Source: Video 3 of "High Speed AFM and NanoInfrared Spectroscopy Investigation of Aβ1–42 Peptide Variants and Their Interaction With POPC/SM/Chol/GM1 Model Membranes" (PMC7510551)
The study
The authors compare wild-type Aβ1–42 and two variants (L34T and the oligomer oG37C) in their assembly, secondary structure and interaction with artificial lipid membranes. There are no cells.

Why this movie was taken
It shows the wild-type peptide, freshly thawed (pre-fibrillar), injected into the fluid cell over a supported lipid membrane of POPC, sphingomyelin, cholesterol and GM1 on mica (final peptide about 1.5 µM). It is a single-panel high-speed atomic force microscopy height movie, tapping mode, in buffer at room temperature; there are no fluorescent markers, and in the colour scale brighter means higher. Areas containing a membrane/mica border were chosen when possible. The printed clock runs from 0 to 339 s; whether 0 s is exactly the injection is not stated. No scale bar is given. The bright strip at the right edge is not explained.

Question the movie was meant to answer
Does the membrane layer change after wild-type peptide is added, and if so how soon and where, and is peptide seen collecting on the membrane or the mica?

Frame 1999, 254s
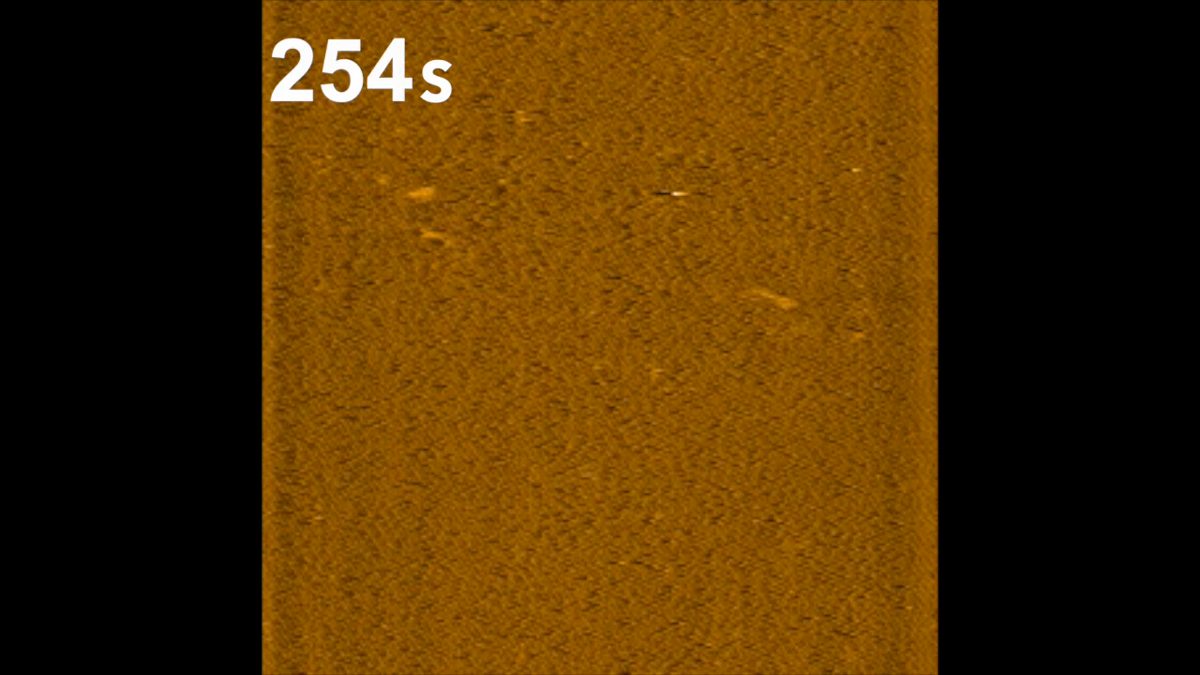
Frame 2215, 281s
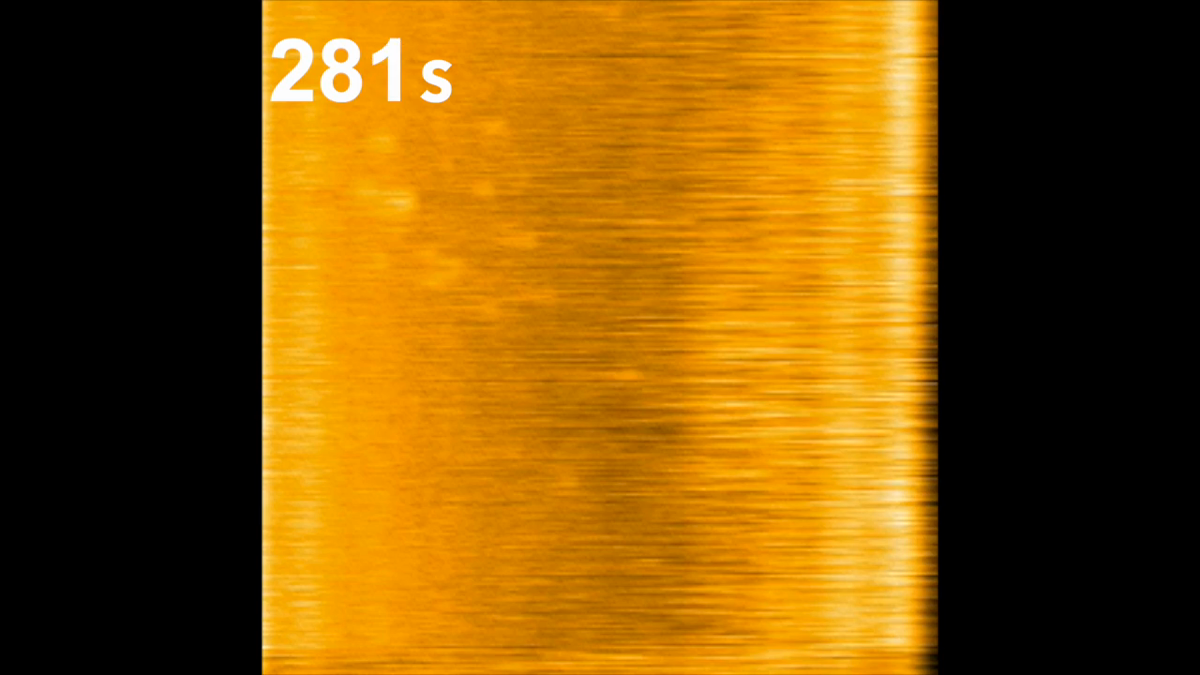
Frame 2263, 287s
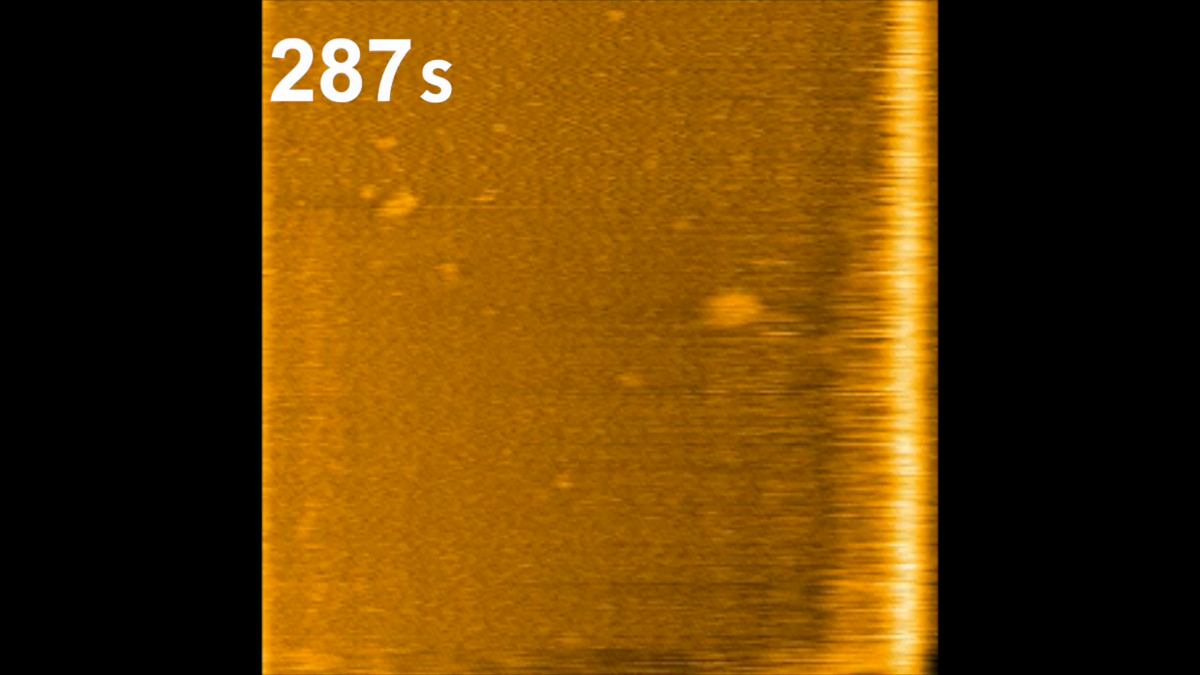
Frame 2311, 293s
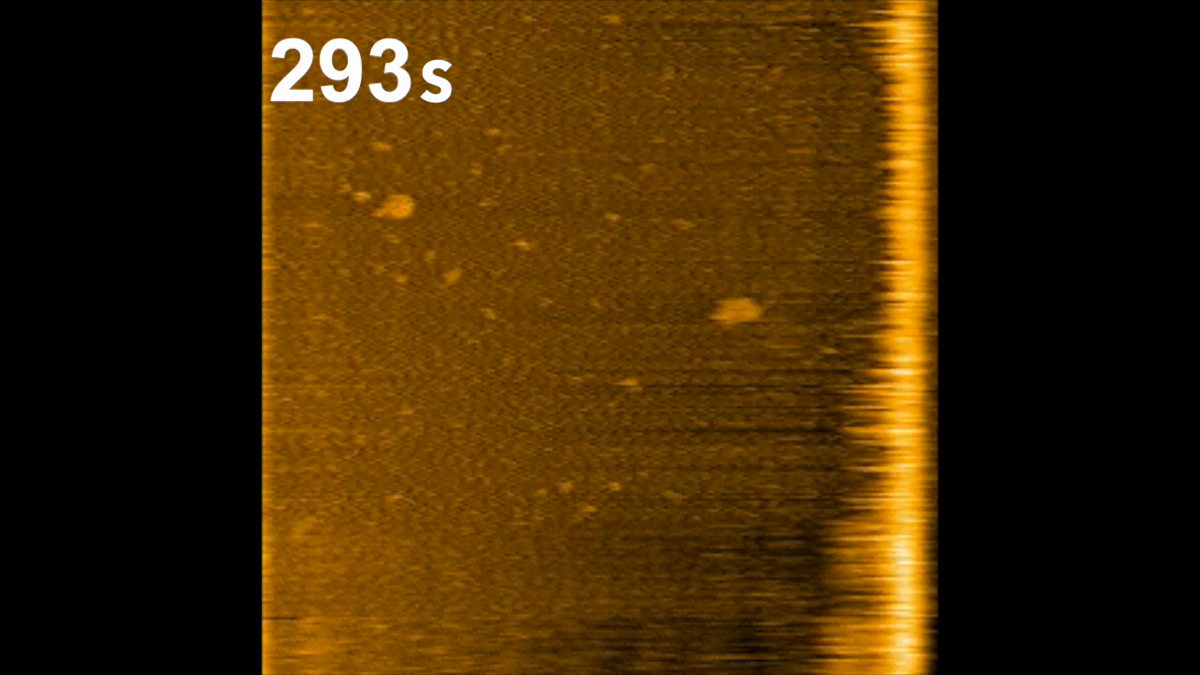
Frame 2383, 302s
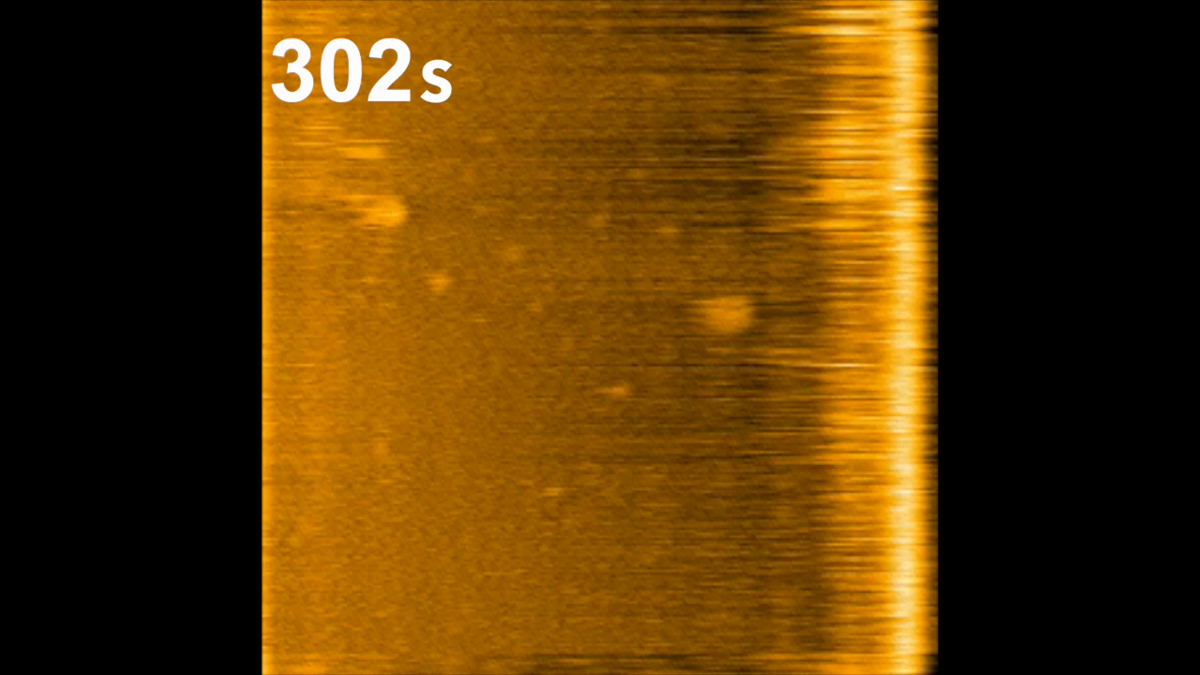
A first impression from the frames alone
A mound replaces a nearly vanished membrane remnant. Seen: the strip is a short streak at 271 s and, in the notes, a faint sliver near 275 s. A distinct rounded mound stands there at 287 s and remains in sharper scans at 290 and 293 s, larger than the head speck. Inference: a pinned lipid site may capture a lipid-peptide aggregate, lipid may ball up, or the tip may drop debris while tracking fails. Persistence and contrast with the speck make blur alone unlikely. It is the clearest visible gain, but not proof of Aβ.

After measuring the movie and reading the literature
A mound replaces a dissolving membrane remnant
As an artificial membrane dissolves after Alzheimer's peptide is added, one of its last slivers almost vanishes and within about ten seconds a rounder lump, over twice as large in outline, stands at the same spot, but this happened once, while the microscope was tracking badly, and what the lump is made of is unknown.

The membrane in this movie is eaten back until three small remnants are left: an upper and a lower head piece on the left and a thin strip on the right. The reader noticed that the strip became a mound. This is seen once, at 1 of the 3 remnants, and at none of at least five remnants tracked in Video 2.

At 261-274 s the strip measures about 41 x 13 px. At 276 s it is almost undetectable (blob z 1.7, against 15.2 one scan earlier); four control particles remain visible and two are faint. It is clear again at 285 s (z 7.9) and unmistakable at 288 s (z 30.3). By 290-300 s the object is about 39 x 26 px, 2.4 times the area, with a peak no lower, and the larger area holds at four thresholds. Registration on fixed particles places it on the strip's own site, within 4-7 px, less than about 10 nm (scale).

This is not ordinary blur. Poor feedback smears along the fast axis, but the growth is along the slow axis; ten neighbours show a median row change of 0.95; and later lapses inflate the mound only temporarily. It lasts to the end, shrinking from about 805 to 629 px in sharp scans.

Whether material was gained is less certain. Aperture volume rises 2.24-fold against a control median of 1.06, but one control equals that, and by 326-337 s the figures are 1.88 against 1.62, with the head speck higher at 1.99. The display is rescaled and no height is calibrated. So change of shape and outline is shown; net gain is only suggested.

The cause is untested. The change falls in the three worst-tracking scans of the late movie, so tip-assisted piling at a pinned site is most likely (about 45%). Against it, about a third of late scans track poorly and later lapses added nothing. Spontaneous capture of lipid-peptide material (about 22%) is weakened because the head speck grew gradually, mostly before the lapse. Shrinkage argues mildly against growing amyloid. The first reader's caution that this is not proof of Aβ is right.

The paper reports total dissolution and no peptide accumulation. Its last panel, 241 s after injection, precedes the mound, so the event is unreported, but it does not overturn that conclusion.

The nearest opened paper, on Pep-1, already describes peptide-lipid aggregates at eroding patch edges. What remains new is one remnant replaced by a mound at its own site. Raw trace and retrace heights for 270-290 s would decide.

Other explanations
1. Spontaneous capture of lipid or lipid-peptide material from solution (about 22%). For: the head speck also grew (aperture 1.73x to 1.99x) and some small particles grew. Against: the head speck's area rose gradually, 195 to 334 px, before the lapse and was 371 px after it, so it shows no matching step; the strip site then shrank; 0 repeats in Video 2; peptide cannot be seen.
2. The remnant rounds up or spreads with volume roughly conserved (about 15%). For: late aperture volume differs little from controls, and volumes are uncalibrated. Against: early aperture volume 2.24x against 1.06x, with peak not lower.
3. Imaging force: a soft mound compressed or swept by earlier scans and seen fully later (about 12%). For: scan settings evidently changed. Against: the 273-274 s scan, with the same bright right edge as later scans, still shows a thin 33 x 13 px strip.
4. Unrelated tip debris at a random place (about 3%). Against: within about 10 nm in a field of about 845 nm.
5. Blur or tip-shape change alone (about 3%). Against: control particles. For: controls widen slightly (area 1.15x to 1.39x).

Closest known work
PMC12735085 (passages read), nearest: Pep-1 on POPC-based patches. Same: edge erosion, detergent-like loss, and particles read as peptide-lipid aggregates at patch rims. Differs: another peptide, stepwise additions, particles on surviving rims. 
PMC11783366 (passages read): S100A8 by HS-AFM. Same: detergent-like edge dissolution, protein on mica with protrusions around the membrane. Differs: protein film over 12-20 min. 
PMC7510551 (source, passages read): dissolution, no accumulation. 
What is left as new: one remnant fading and being replaced by a larger-outline mound on its own site. 
PMC5216700, PMC10672887, PMC4281140, PMC8153238, PMC10953358: search entries only, not opened. Ewald et al. 2019 did not come up in the search.

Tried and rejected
Blur from lost tracking alone: rejected. Drift to another site: rejected. A firm volume gain: not upheld; one control reaches 2.26x at 290-300 s and by 326-337 s the site (1.88x) lies inside the control range (0.91-3.71) and below the head speck. Head speck as a second example of the step: rejected, gradual and mostly before the lapse. The 154-179 s lapse as a size control: unusable, segmentation leaked (1,564 to 8,634 px). Deposition trend from particle counts: not claimed (36 at 273 s, 41 then 28 at 295-300 s). Repeat in Video 2: none.

